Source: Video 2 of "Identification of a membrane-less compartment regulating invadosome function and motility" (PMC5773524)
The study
The authors use cultured invasive cells, mainly NIH-Src cells (mouse NIH-3T3 fibroblasts stably transformed with constitutively active Src-Y527F), which form large invadosomes: actin-rich structures that degrade extracellular matrix and can be arranged as dots, clusters or rosettes. They ask what the scaffold proteins liprin-α1, ERC1 and LL5 do in these cells.

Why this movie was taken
It is part of the basic live description of one scaffold protein and invadosomes in the same cells. NIH-Src cells were co-transfected with GFP-LifeAct (green, labels F-actin, used to mark the actin-rich invadosome core) and mCherry-ERC1 (red, the scaffold protein ERC1). No drug or siRNA treatment is stated for this movie. Single merged two-colour view, laser scanning confocal microscope, 63x objective. One frame per minute for 60 min (61 frames). No clock or scale bar is visible in the frames shown; pixel size is not given.

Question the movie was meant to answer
Where are the ERC1 and F-actin signals relative to each other, and how does each behave over one hour?

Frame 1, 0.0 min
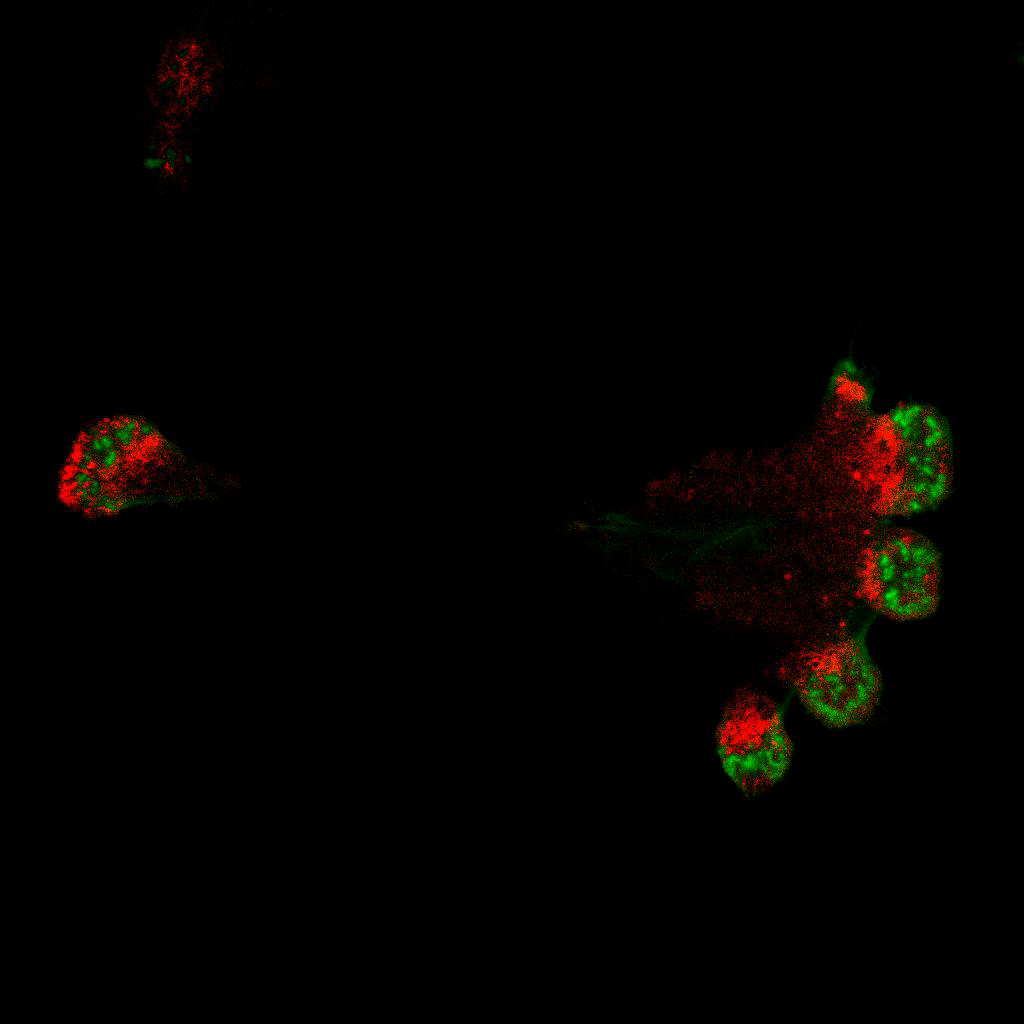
These Src-transformed fibroblasts are building invadosomes, ventral actin structures that press on and degrade the matrix. In other work, active Src phosphorylates adaptors such as Tks5 and cortactin, Arp2/3 and N-WASP assemble the branched actin core, and proteases such as MT1-MMP are delivered around it; cores turn over in minutes. ERC1 is a cytosolic scaffold which, with liprin-α1 and LL5, forms plasma-membrane-associated platforms at the edge of migrating cells. These are thought to organise adhesion turnover and perhaps capture microtubules and vesicles. The movie asks whether ERC1 belongs to the actin core or to a neighbouring compartment, and whether the two move together.

At the start, the large cell is already polarised: a fan-shaped body with faint actin bundles toward its narrow end carries several rounded lobes on the opposite side, apparently joined by thin actin-lined edges. LifeAct marks dots and short, curved clusters of cores in most lobes, while ERC1 is densest just behind them, at the lobe bases, with weaker signal between cores. The smaller polarised cell intermixes the two more closely, ERC1 filling spaces around its cores. Overlap is scarce in both, so ERC1 appears to adjoin the cores rather than build them. Which way the lobes advance, one frame cannot say.

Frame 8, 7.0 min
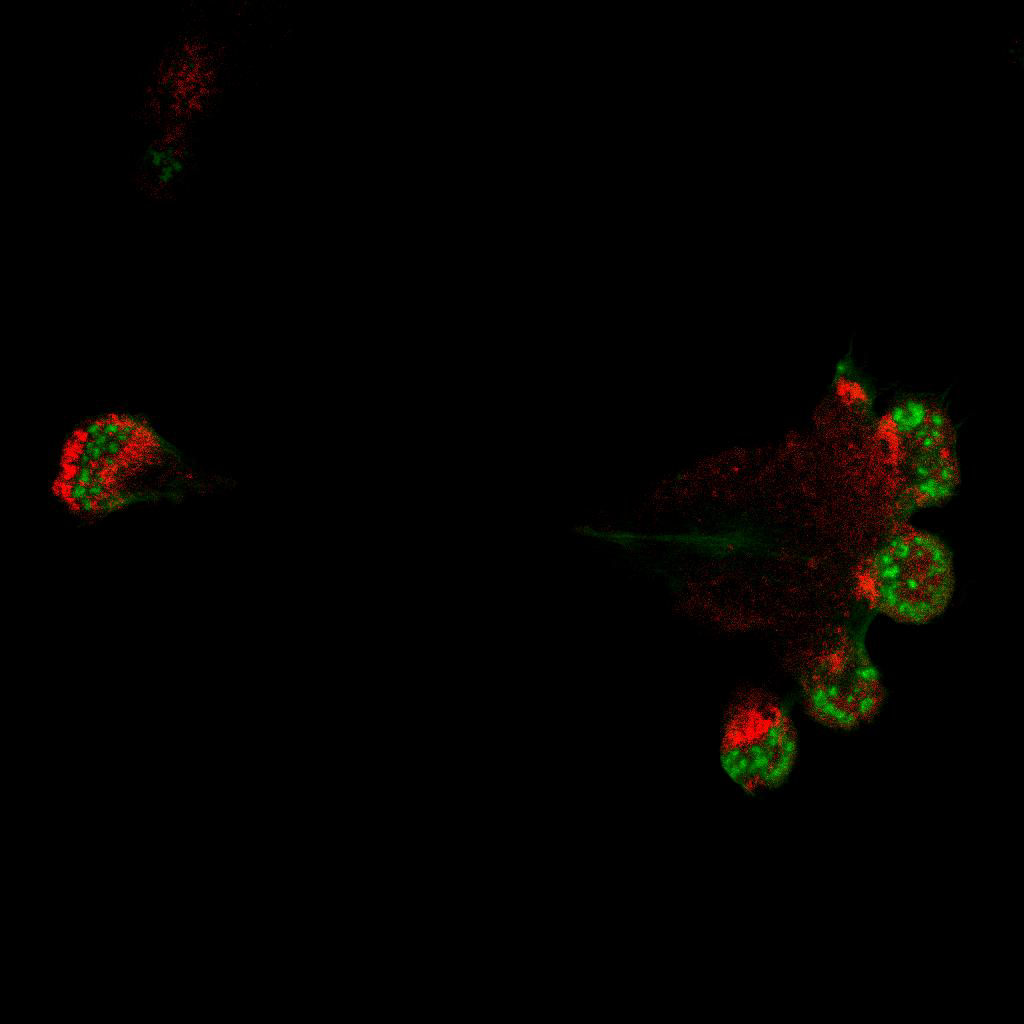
The large cell is pushing its lobes outward, most clearly the upper two, while its narrow end stays nearly in place. This supports reading the lobes as the front and the narrow end as the tail. Inside the tail, faint actin bundles gather into one straighter bundle by about 4 min, probably through actomyosin tension.

Invadosome cores rearrange within minutes. In the second lobe they spread toward the periphery, with ERC1 speckling the core-poor middle, and in the uppermost lobe they gather into clusters at its ends. Such shifts probably reflect cores disassembling and new ones nucleating nearby, although one-minute sampling cannot exclude sliding.

ERC1 patches keep their place at the lobe bases but differ in fate. Total ERC1 signal falls by about a tenth in these minutes, with LifeAct steady, so some dimming is probably bleaching. The patches behind the uppermost and third lobes shrink more than that, which suggests local redistribution or dissociation, whereas those of the second and lowest lobes roughly keep pace. The smaller cell's cores become more distinct dots between an ERC1-rich leading rim and a rear band. The two proteins thus remain adjacent but rearrange separately.

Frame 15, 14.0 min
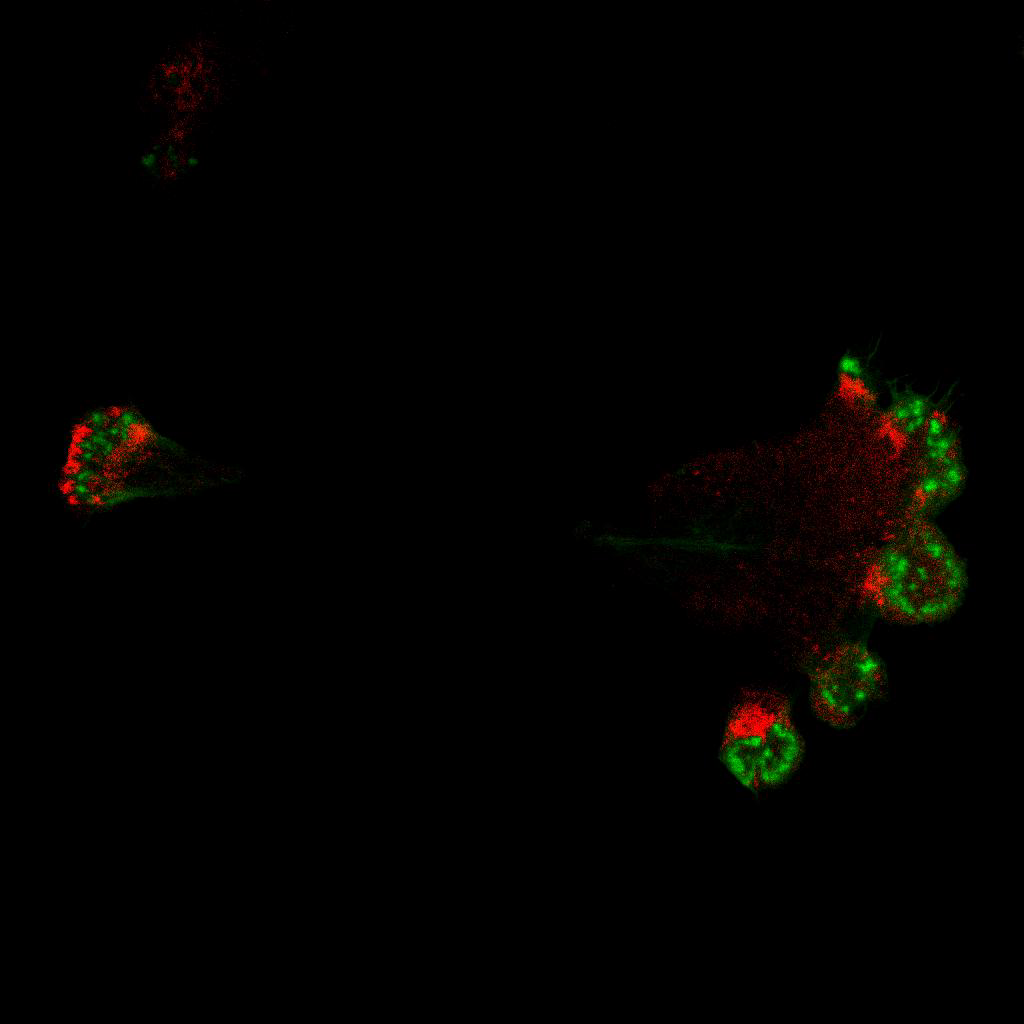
The large cell keeps advancing by its lobes, but not evenly. The second lobe widens and moves outward, its cores staying mostly near the margin, and the ERC1 patch at its base follows. The third lobe narrows and loses several cores while its basal ERC1 disperses, more than the cell-wide dimming explains, perhaps because its local adhesion or Src signalling is weakening.

Cores are forming, dissolving and merging. At the small uppermost tip, a LifeAct spot present from the start brightens until about 5 min, fades by 8 min and rebuilds into a brighter cluster by 14 min, while the ERC1 patch just behind it stays dense. ERC1 therefore outlasts one core cycle here, but with both present from the start the order of arrival is unknown. In the uppermost lobe, one cluster opens into a small rosette-like ring at about 8 to 11 min. In the lowest lobe, scattered cores join into curved, rosette-like bands, yet the adjoining ERC1 patch barely changes.

The smaller cell's ERC1-rich leading rim breaks into patches while its margin holds at the front and edges outward on the flank nearest the dim third cell. Its rear ERC1 band concentrates toward one side, still beside the cores. ERC1 therefore looks like a neighbouring platform that can persist at one site and disperse at another.

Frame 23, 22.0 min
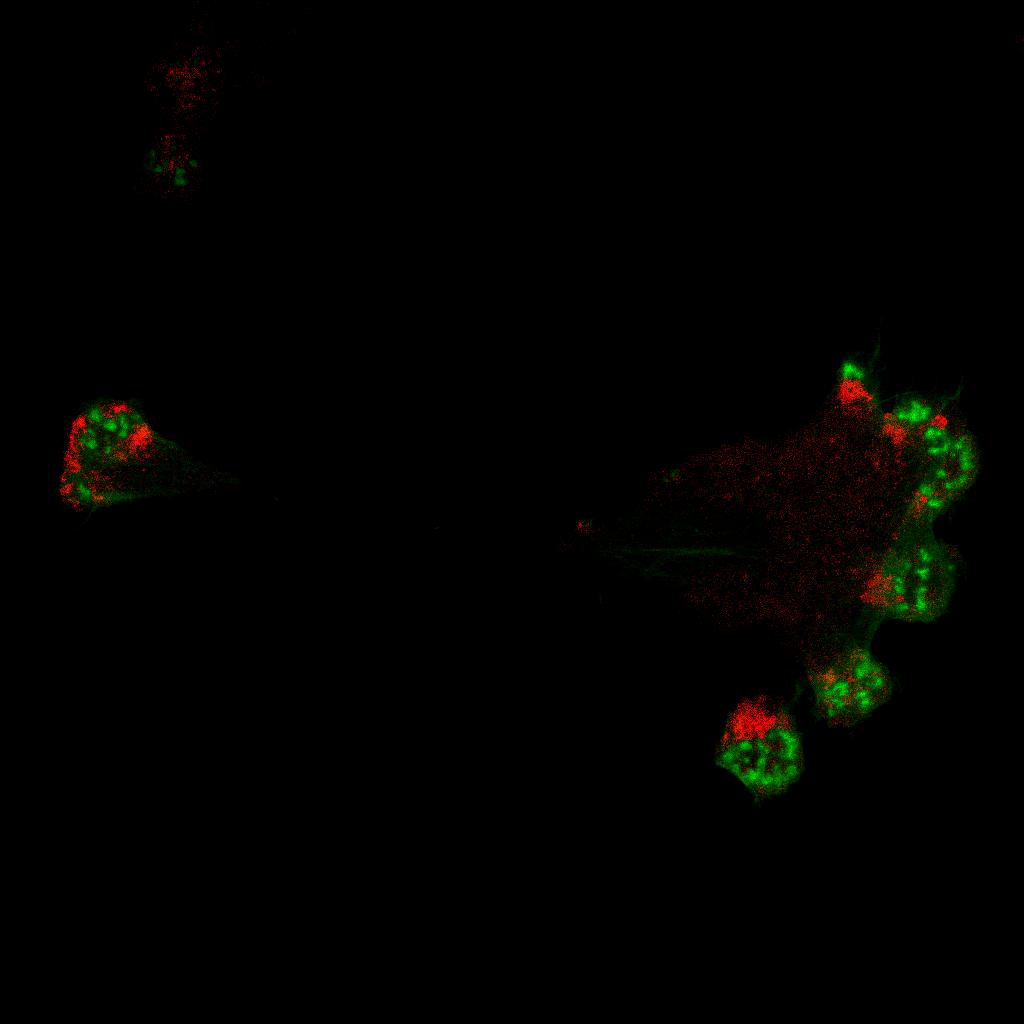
The large cell's lobes now behave as independent units, each cycling between protrusion and core remodelling. The second lobe pushes out until about 17 min, then its margin pulls back. Its peripheral ring of cores resolves into two short rows nearer the base, leaving an outer zone with diffuse LifeAct but few cores. The basal ERC1 patch stays in place and loosens somewhat; most of its dimming follows the fall in ERC1 signal seen in all three cells while LifeAct stays nearly constant, so bleaching probably accounts for it. The uppermost lobe, meanwhile, advances with its cores.

The third lobe regains several cores, and a little ERC1 reappears at its base against that general dimming, so its earlier weakening was reversible. In the lowest lobe the curved bands break into dots and short bars while the dense ERC1 patch barely changes, so in this lobe the core pattern is remodelled faster than the ERC1 patch.

The smaller cell loses cores from its middle, and its rear ERC1 band contracts to a compact patch. ERC1 does not fill the vacated area, which argues against it simply occupying core-free space; it probably needs local membrane or adhesion cues.

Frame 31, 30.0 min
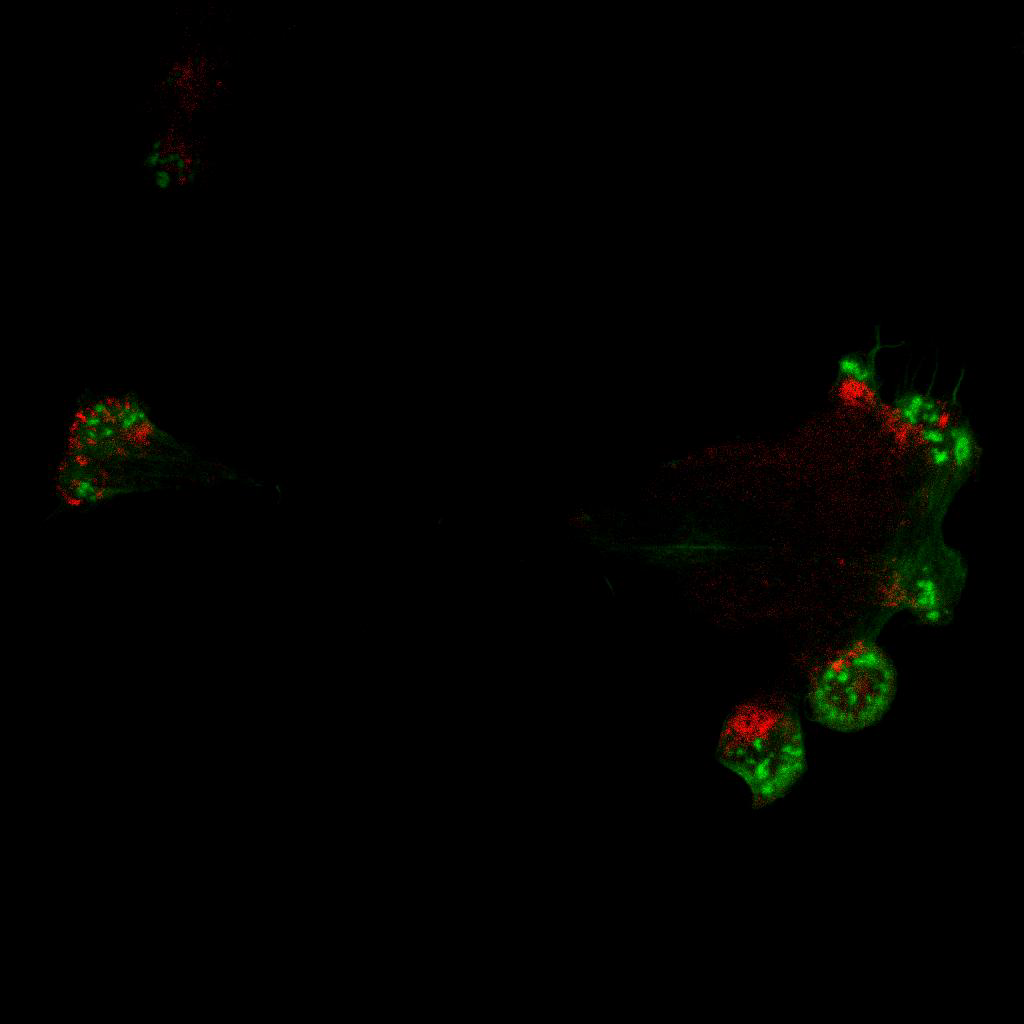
The large cell is redistributing invadosomes among its lobes, dismantling them at some sites while building them at others. Along the lower flank of the uppermost lobe, cores shorten into a few dots and vanish between about 23 and 29 min, and their small ERC1 patch fades in the same minutes. Linear actin bundles now span that edge, probably contractile, as its concave outline suggests. The second lobe's cores collapse into one compact basal cluster and its ERC1 thins further, while its margin spreads outward again with diffuse LifeAct, so protrusion there does not require peripheral cores.

The third lobe does the opposite. ERC1 condenses into a basal band by 25 min, then the lobe rounds up and fills with small cores, many near its rim, with ERC1 speckles at the centre. The lowest lobe's ERC1 patch persists while its cores rearrange.

In the smaller cell, the rear ERC1 patch shrinks and speckles intermix with cores without clear overlap. ERC1 and cores thus share local fates at some sites, perhaps through common adhesion cues, yet stay separate compartments.

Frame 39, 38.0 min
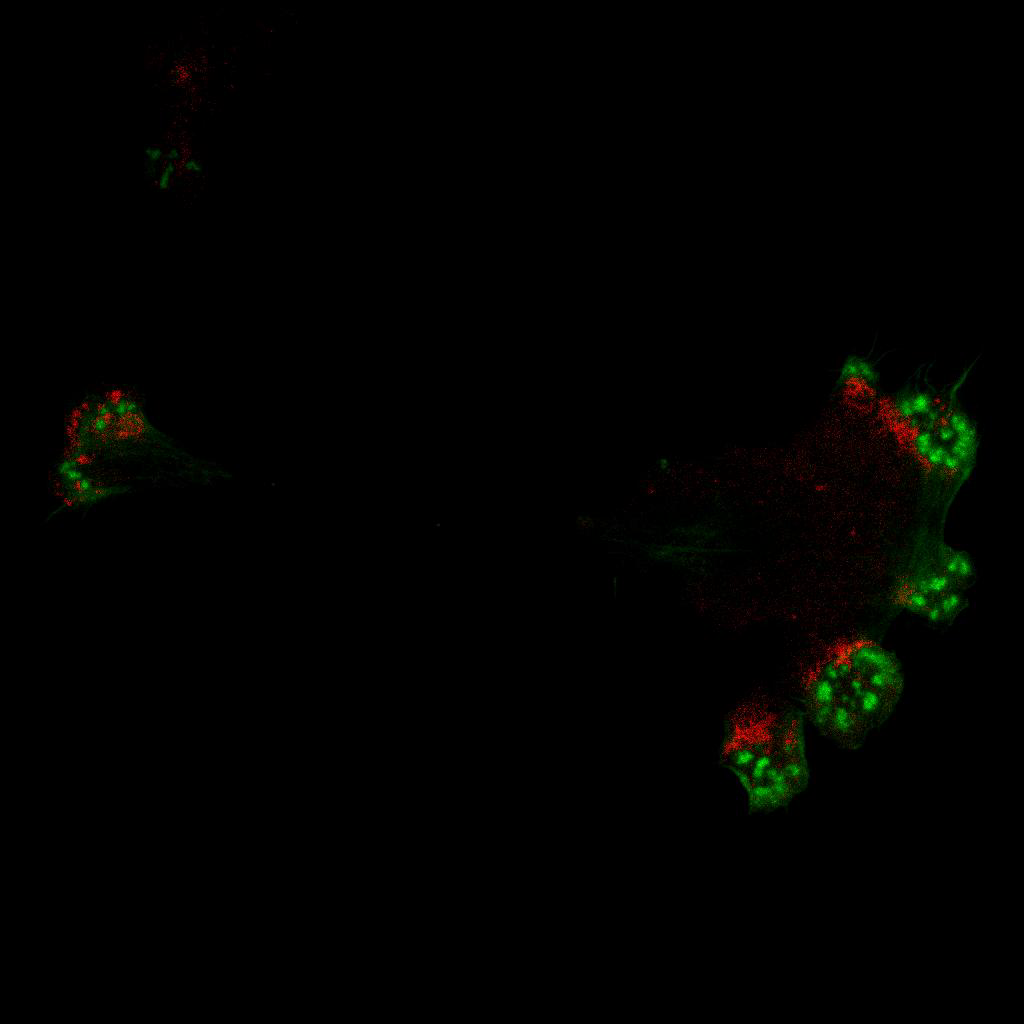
The large cell is now rebuilding invadosomes across most of its front, with cores reorganising into larger units. In the second lobe, cores appear near the outer margin by 31 to 33 min, then the compact basal cluster loosens into separate cores across the lobe. Its basal ERC1 stays sparse and even shrinks, so local ERC1 abundance does not set core number here; this weakens the shared-fate idea.

In the uppermost lobe, cores close into a rosette-like ring by about 34 min as the ERC1 behind them gathers into a denser band. The small tip is the exception: from about 33 to 36 min its ERC1 patch and its core both begin to fade. The third lobe's many small cores give way to fewer, larger ones, through fusion or growth of some and loss of others, while ERC1 thins at its centre and strengthens at its base. The lowest lobe's long-stable ERC1 patch finally loosens and a small side patch forms among the cores, so this platform too is remodelled.

In the tail, the straight actin bundle starts to splay from about 33 min, probably as tension along it eases. The smaller cell's cores separate into two groups, with ERC1 beside both.

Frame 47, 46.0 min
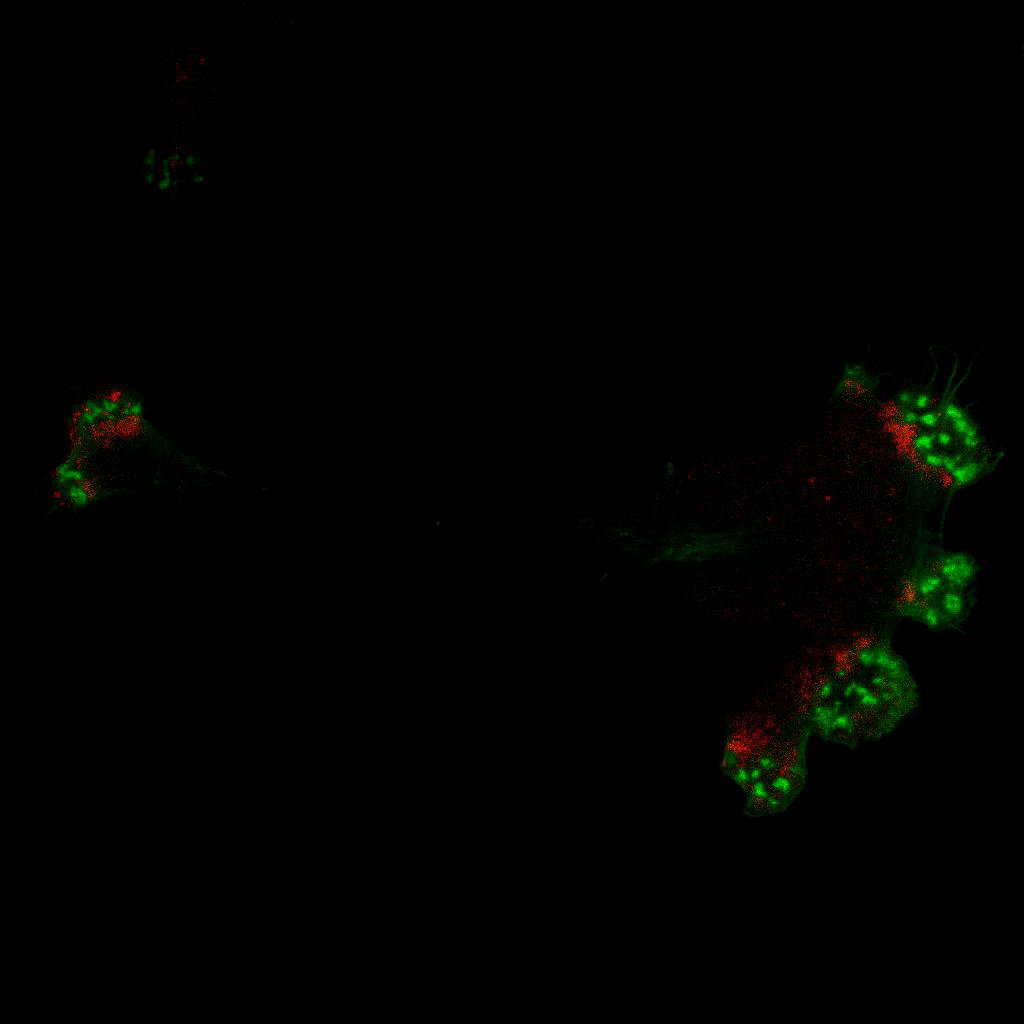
The large cell is moving its invadosome activity away from the weakest protrusion and into larger core assemblies elsewhere. At the small uppermost tip, the fading cores dissolve into diffuse LifeAct while the adjoining ERC1 patch keeps shrinking, most steeply over about 39 to 43 min. ERC1 therefore dissociates or redistributes as this site is dismantled. In the neighbouring uppermost lobe, cores link into longer curved segments and the lobe advances, as ERC1 extends along its base toward the lower flank. This band keeps its signal while ERC1 dims across the cell, so it is taking a growing share, possibly including ERC1 released at the tip.

The third lobe repeats what the second did earlier: its margin spreads with diffuse LifeAct and cores become sparse near the rim but remain in the interior, probably reflecting lamellipodial Arp2/3 actin taking over the edge. Its basal ERC1 loosens and extends toward the lowest lobe, whose patch also thins. The second lobe instead gathers its cores into fewer, bigger clusters beside a small, persistent ERC1 spot.

In the smaller cell, the two core groups become more compact, and ERC1 condenses into a band behind the upper one.

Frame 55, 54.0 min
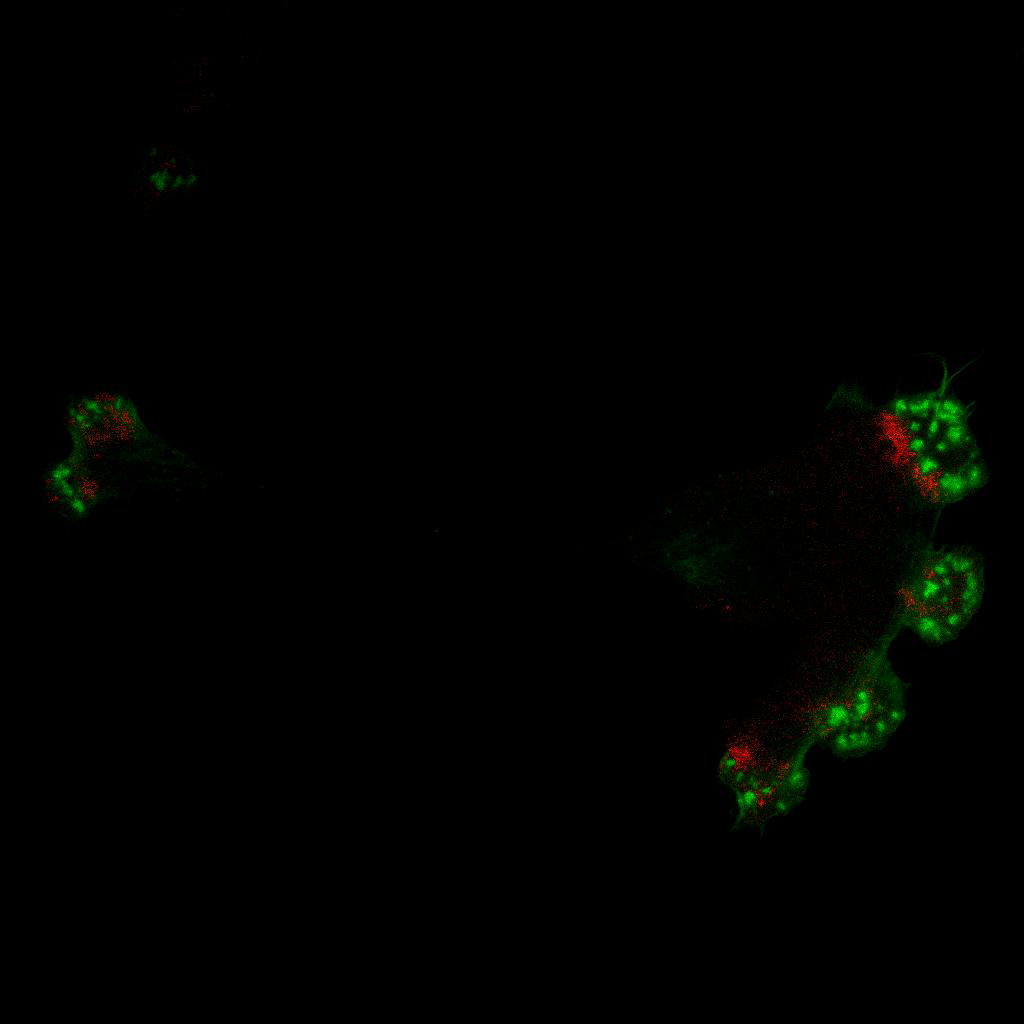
The large cell is drawing in its rear while dismantling one flank of its front. In the tail, the actin bundle had already splayed before the narrow end moved; the end retracts from about 48 to 50 min and the remaining strands disperse into diffuse LifeAct after about 51 min. This probably reflects rear adhesions letting go, with the loss of aligned actin suggesting that tension had eased beforehand.

The third lobe shrinks: cores disappear from its upper part and the rest gather lower and nearer the base. Its upper basal ERC1 fades over the same minutes and linear actin spans that edge, as happened earlier on the uppermost lobe's flank. Such paired losses suggest a common local cue, perhaps weakening adhesion. At the small tip, ERC1 also vanishes.

The second lobe does the reverse, enlarging as its big clusters give way to many small cores, partly in a peripheral ring, with ERC1 speckles appearing inside. The uppermost lobe's ERC1 band persists while its cores rearrange, so the platform again outlasts individual core arrangements.

In the smaller cell, the upper cores weaken as the ERC1 band loosens among them, while the lower group spreads outward.

